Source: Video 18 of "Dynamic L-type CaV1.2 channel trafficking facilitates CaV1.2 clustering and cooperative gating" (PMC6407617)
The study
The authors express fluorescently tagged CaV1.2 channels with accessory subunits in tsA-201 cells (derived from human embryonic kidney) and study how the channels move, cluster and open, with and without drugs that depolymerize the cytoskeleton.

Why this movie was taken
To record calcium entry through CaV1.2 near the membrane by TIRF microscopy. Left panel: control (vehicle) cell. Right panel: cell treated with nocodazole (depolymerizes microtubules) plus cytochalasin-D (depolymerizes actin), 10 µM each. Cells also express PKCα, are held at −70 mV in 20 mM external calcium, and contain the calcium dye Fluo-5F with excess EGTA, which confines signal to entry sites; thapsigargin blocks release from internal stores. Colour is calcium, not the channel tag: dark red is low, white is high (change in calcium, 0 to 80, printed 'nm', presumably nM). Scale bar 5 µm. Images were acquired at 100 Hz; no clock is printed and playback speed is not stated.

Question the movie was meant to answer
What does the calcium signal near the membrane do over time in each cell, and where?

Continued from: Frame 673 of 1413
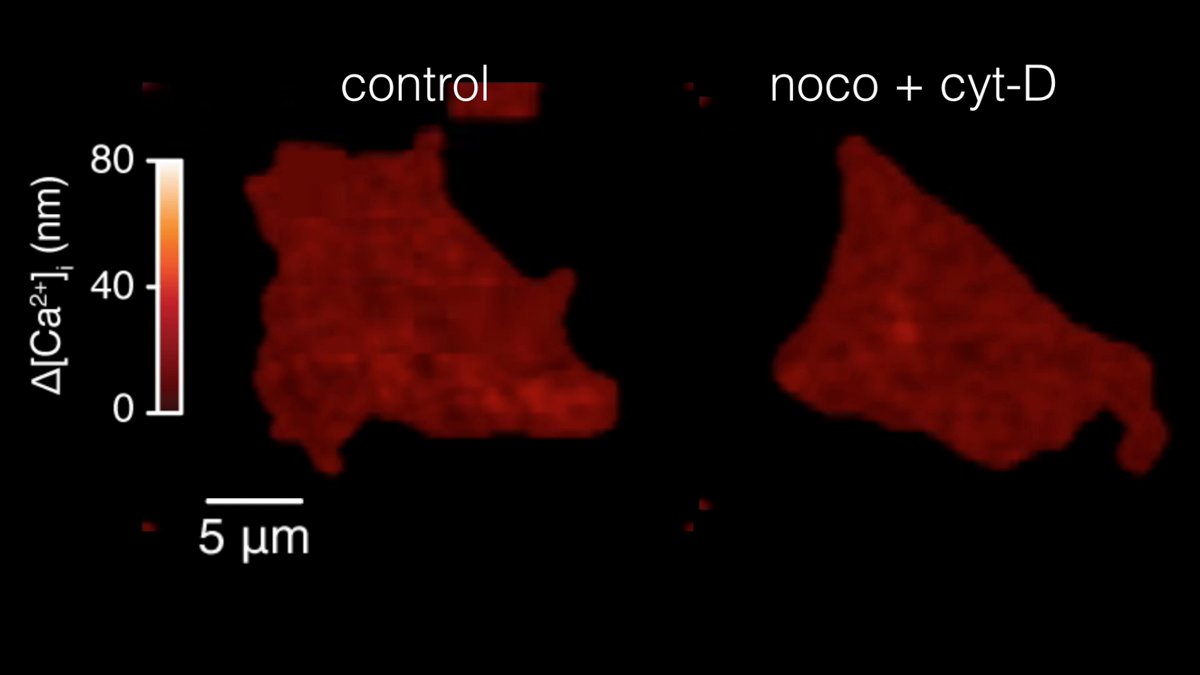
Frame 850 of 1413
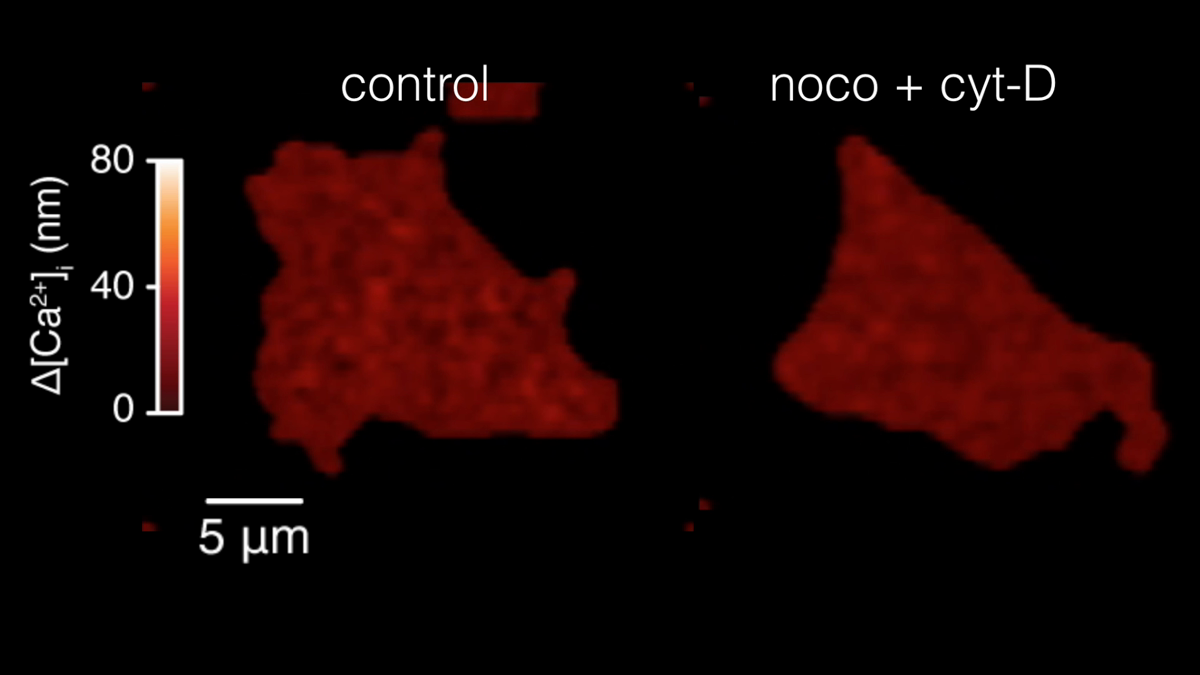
The treated cell has one CaV1.2 entry site after all: the weak spot in its middle flickers on and off at the same place until about frame 755, and then goes silent. Calcium there mostly sits at 20-24 nM, peaks twice at about 27 nM and drops to rest for short gaps, while no other patch in that cell stays raised over the same stretch. Channels can therefore open repeatedly at one place without intact microtubules and actin. The largest rise is only about 15 nM above rest, below the 37-38 nM reported elsewhere for one opening (PMC4360655), which suggests brief openings averaged within a frame, or membrane farther from the glass.

In the control cell's lower arm, calcium sharpens at once into a compact core of about 42 nM, its strongest so far, stays raised with further peaks near 38 nM until about frame 740, then subsides to a faint trace with one weak return near 830. The strongest rise, about 30 nM, approaches that of one open channel, so the arm may hold a single active channel. The main site stays shut, a much longer pause than those between its earlier bursts. Both cells end at rest, and one cell per condition cannot establish a drug effect.

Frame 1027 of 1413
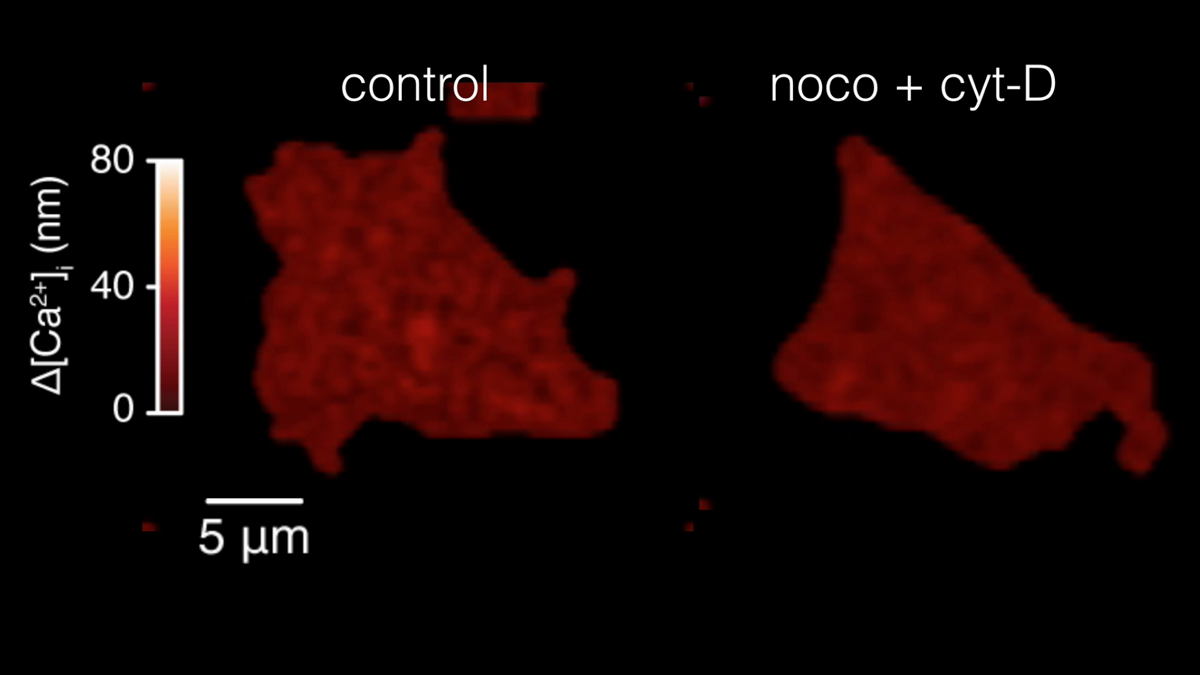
The control cell's lower arm takes up calcium once more and then falls quiet, as both recordings come to an end. In the arm, calcium flickers at about 24-27 nM from near frame 886, peaks once at about 32 nM, weakens and merges with background. That order fits a few brief CaV1.2 openings followed by spread and capture of calcium-bound dye. The main site stays shut apart from, at most, a faint flicker near frame 970.

The treated cell shows no clear entry and its mid-cell site does not return; its faint patches do not recur in one place.

From about frame 982 in the treated panel and about frame 1000 in the control panel, the movie shows its opening images again, down to the same background mottling. The faint rise of about 25 nM now visible in the lower central footprint is therefore the weak signal from the start of the recording, shown again, and not the main site reopening. Within the unrepeated record, the main cluster never resumes resolved openings after its last burst, so this movie cannot say whether its channels are in a long silent gating state, inactivated, or gone from the membrane.

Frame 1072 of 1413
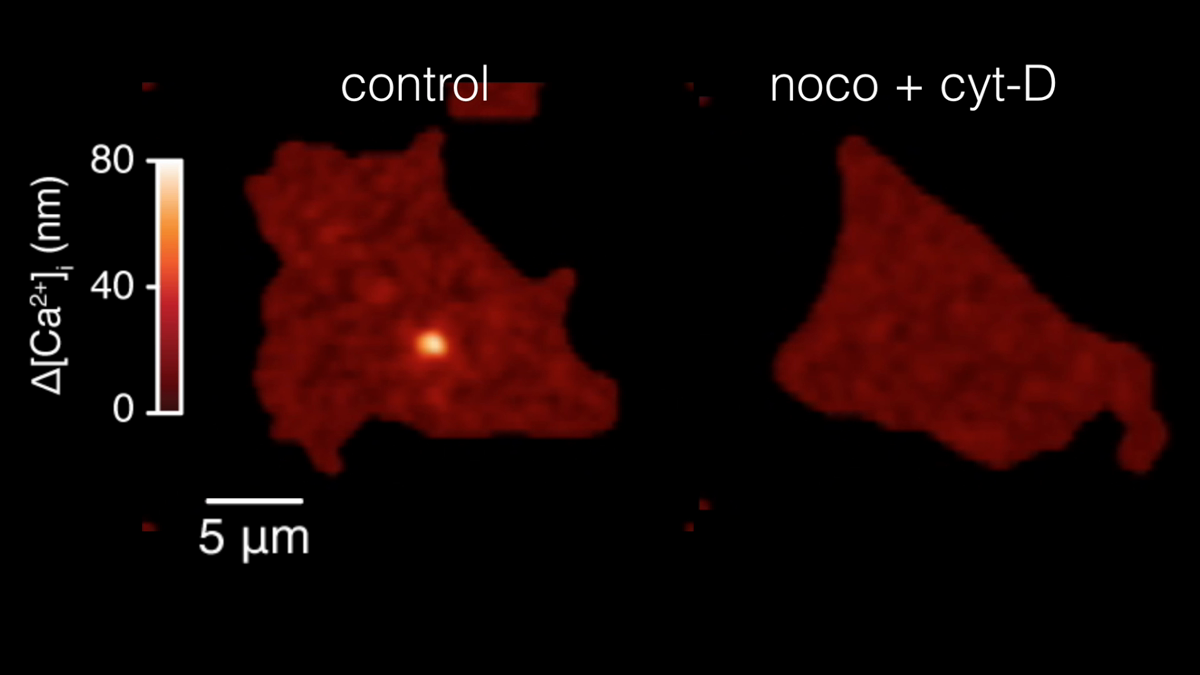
The control cell appears to fire again, but this is its first burst shown a second time, so it does not mean that the silent main site has reactivated. The same images, with the same background mottling, passed about 1,000 frames earlier. Any difference in peak height from the first showing comes from which frames are sampled.

The repeat does give a second look at the first two openings. Calcium rises to about 64 nM, falls over several frames through 50 and 30 to about 20 nM, and hovers at 20-32 nM before surging to the top of the scale, where it is still above 70 nM. The gradual first fall could be one channel closing before another, or calcium-bound dye dissipating. The persistent weak signal between the two openings probably means that channels flicker briefly or that dye-bound calcium has not fully cleared. The surge, more than 60 nM above rest, probably needs two or more channels open together, since one opening adds about 37-38 nM in other work (PMC4360655).

The lower arm is quiet because its site had not yet begun to fire at this stage of the recording. The treated panel, also repeating, shows no clear entry.

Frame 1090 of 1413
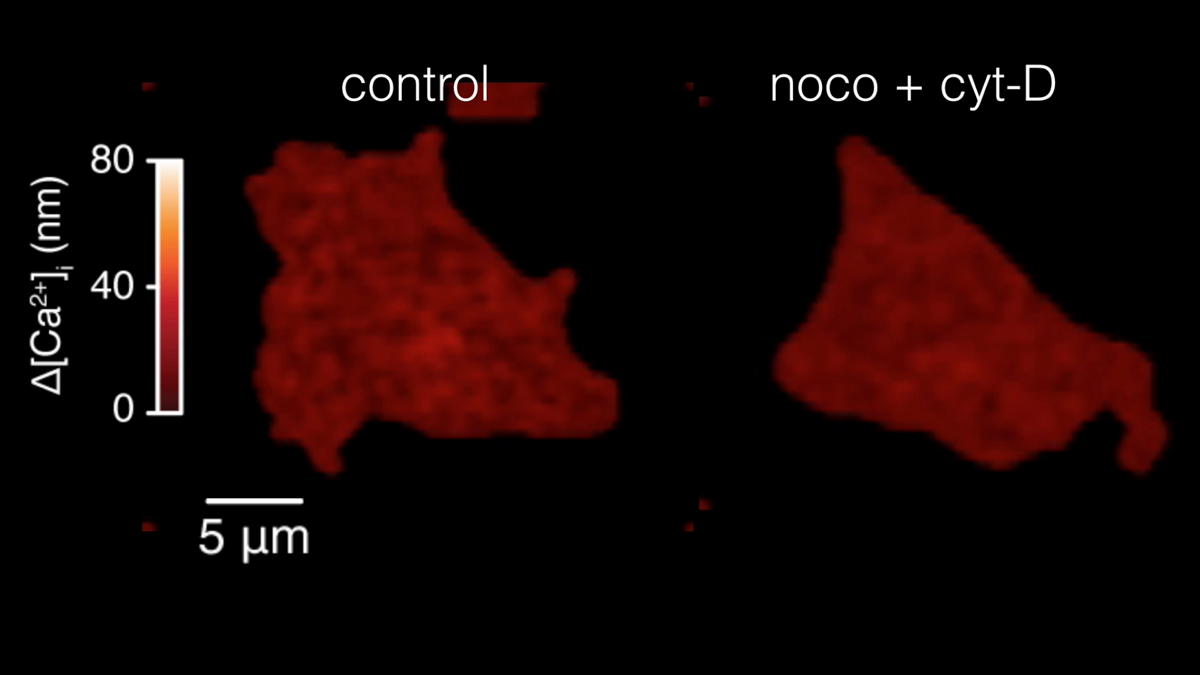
The control cell's main cluster holds its channels open for a sustained stretch and then nearly shuts, in a second showing of its first long burst. Calcium swings between roughly 70 nM and the top of the scale, so influx keeps pace with EGTA capture. This probably takes two or more channels, with the number open changing from moment to moment.

The shutdown is graded. Calcium falls to about 60 nM, then to a core near 45 nM with a weak skirt to one side, then to a blurred patch of about 20-25 nM. Channels closing one after another would suit this, because the core stands about 34 nM above rest, close to the 37-38 nM reported elsewhere for one opening (PMC4360655). No level is held, however, so dye-bound calcium dissipating after a joint closure remains possible. The final patch, with no core, is probably that residue.

Because these images repeat earlier ones, they cannot count as a new burst or as evidence of recovery after the long silence. The lower arm is quiet and the treated cell, also on repeated images, shows no distinct entry site.

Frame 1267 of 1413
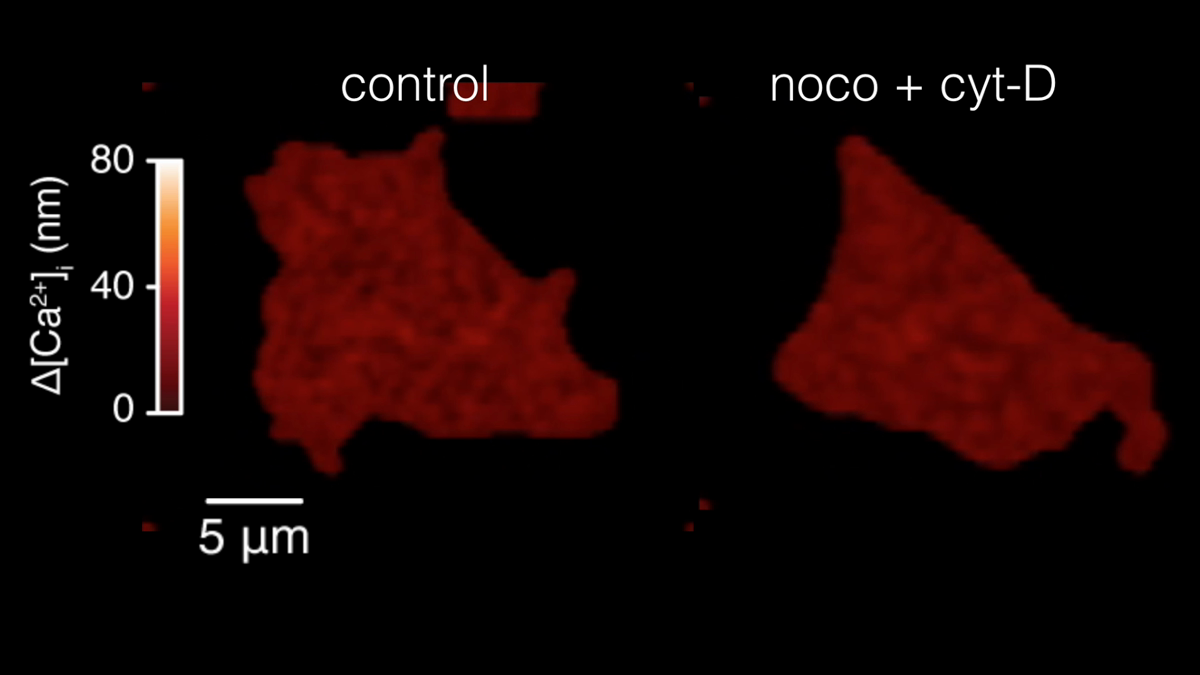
The control cell's main cluster reopens several times and falls silent between them, in a second showing of its early activity. Calcium rebounds from the residual patch to about 60 nM, drops to about 20, returns to about 62 and then 50 nM, and reaches rest near frame 1126. After a pause, a compact core of about 45 nM appears, fades to a faint trace, and gives way to a burst that reaches the top of the scale near frame 1204, dips to about 33 nM, surges again and collapses near 1220. The rest of the interval is quiet.

The 45 nM event, about 34 nM above rest, is close to one opening as measured elsewhere (37-38 nM, PMC4360655), while the burst probably needs two or more channels. Full-strength influx soon after weaker openings shows no cumulative run-down over this stretch. The varying heights fit changing numbers of open channels, by chance or by shifts in gating mode.

These images repeat the first few hundred frames, so they add no new openings to the count. The lower arm shows no clear entry. The treated cell's faint patches keep changing place, so none adds a convincing site.

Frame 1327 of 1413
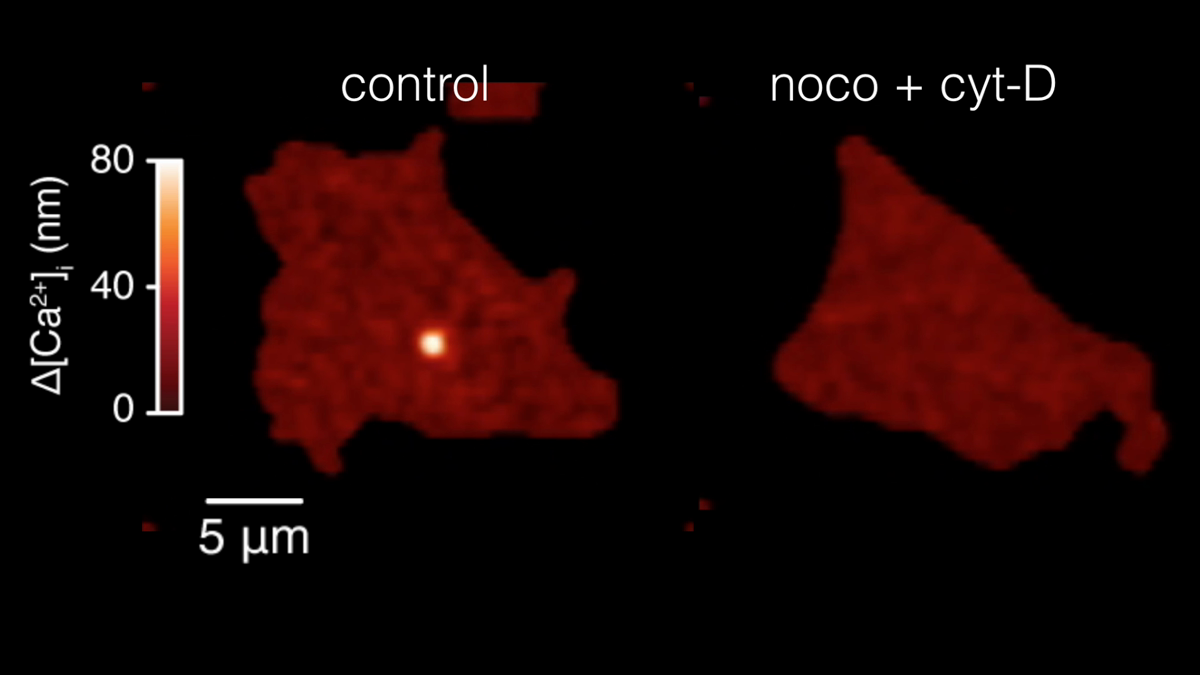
The control cell's main cluster breaks its silence, first with a small opening and then with a surge to the top of the scale; both were already seen about 1,000 frames earlier and are shown again here. Its membrane rests for more than half the interval. A compact spot then reaches about 45 nM, fades to background within a few frames, and is followed by a climb through about 55-63 nM to a bright sparklet about 1.3 µm wide. The small spot, about 34 nM above rest, is close to the 37-38 nM reported elsewhere for one opening (PMC4360655), while the surge probably needs two or more channels open together. Both are centred on the same site, as expected for one cluster.

A single opening just before a grouped one would suit cooperative gating, in which calcium entering through one channel favours opening of its neighbours, but the brief return to background between the two leaves chance equally possible. Because the images are repeated, this does not strengthen the pattern.

The lower arm shows no clear entry. The treated panel, also repeating, shows no clear entry; a faint mid-cell patch is no stronger than its passing noise.

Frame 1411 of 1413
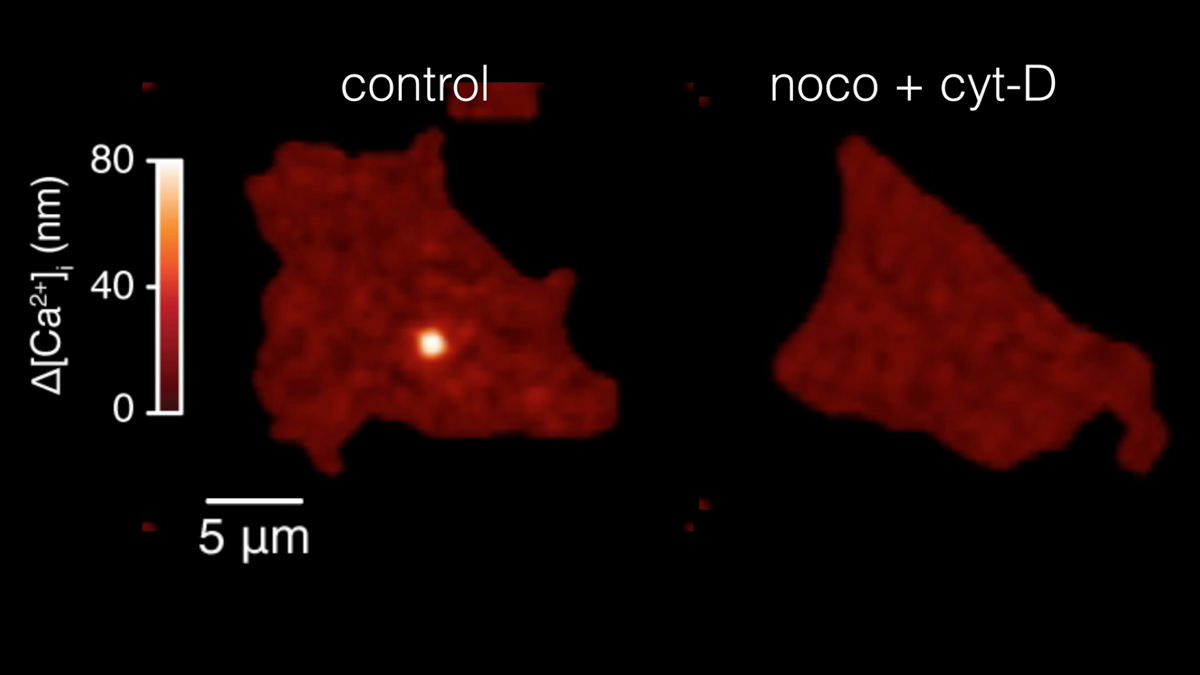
The control cell's main cluster keeps letting calcium in as the file closes, and the last frames cut off partway through this repeated long burst. Calcium reaches the top of the scale repeatedly, with dips to about 33-46 nM, and does not return to rest at any sampled moment, so at least one channel probably stays open or reopens quickly throughout. Levels near 60 nM recur between the peaks. They are about 48 nM above rest, somewhat over the 37-38 nM reported elsewhere for one opening (PMC4360655), so they could mix one and two open channels. Over the whole series the bright cores scatter by only about 0.1 µm, so the cluster does not visibly move while it is active.

The lower arm becomes active near the end, with a small core of about 38 nM some 6 µm away. The membrane between stays low, so the second site opens alongside the main one, and chance overlap is enough to explain this.

These images were shown before, so the recording does not really end with the site open: its last unrepeated images show it shut. The treated cell shows no clear entry. Its sparse, weak signals fit reduced channel activity without an intact cytoskeleton, but one cell per condition cannot separate that from cell-to-cell variation.

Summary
CaV1.2 channels in the cell membrane admit calcium when they open. Fluo-5F reports it near the channel mouth, and EGTA captures it before it spreads. Times are frame numbers, because playback speed is unstated. The unrepeated record runs to about frame 1000 for the control cell and 981 for the treated cell; after that, both panels show their opening images again.

In the control cell, one fixed site in the lower central footprint is faintly active from the start, reaches the top of the scale near 34, and bursts repeatedly until about 418 (64-115, 196-217, 319-418), with pauses between. It then stays shut for the rest of the unrepeated record, apart from at most a faint flicker near 970. A weaker second site in the lower outer arm, about 6 µm away, starts near 390 as the main site finishes and opens intermittently until about 925, reaching 32-42 nM.

The treated cell stays near rest, with one weak mid-cell site active from about 664 to 755 at 20-27 nM, and two single-frame candidates (595, 601). Resting membrane reads about 12 nM in both cells. Neither cell showed a spreading wave.

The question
In the control cell, calcium rises in repeated local bursts at one site, often to the top of the scale (34, 67, 202, 328), then stops there after about 418 while a second, weaker site in the arm takes over (394, 481, 682). In the treated cell, calcium stays low almost everywhere, with one weak, recurring spot (673, 730).

The movie answers where and when clearly for both control sites and the treated mid-cell site, but not for single-frame spots. It fits reduced entry without microtubules and actin, yet one cell per condition cannot establish a drug effect. The repeated images (after about 982-1000) must not be counted as new openings. Scale saturation hides true peaks, and missing timing prevents stated durations.

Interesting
1. The main site's bright cores scatter by only about 0.1 µm over its active spell of some 400 frames. Its channels may be anchored, or simply diffuse little over this record. Confidence is high that the site persists, low about anchoring. Tracking tagged channels alongside calcium, with each cytoskeletal drug separately, would test this.

2. The main site was raised by at least half of one channel's reported signal in about half of the sampled images up to 424, and in none after that before the repeat. Its channels may have switched to a silent gating mode, inactivated, run down or left the membrane; the movie does not show whether they recover. Confidence is high for the switch, low for cause. Longer recordings with tagged channels, PKC inhibition, or calmodulin mutants that block calcium-dependent inactivation would separate these.

3. The arm site gates separately from the main one: it is silent during most of the main site's bursts and active during its silence. It gives smaller signals, at most about 30 nM above rest, against 37-38 nM for one opening elsewhere (PMC4360655). It may hold one channel, open briefly, or lie farther from the glass. Confidence is high for separate sites, low for cause. Counting tagged channels by stepwise bleaching and mapping membrane-glass distance could decide.

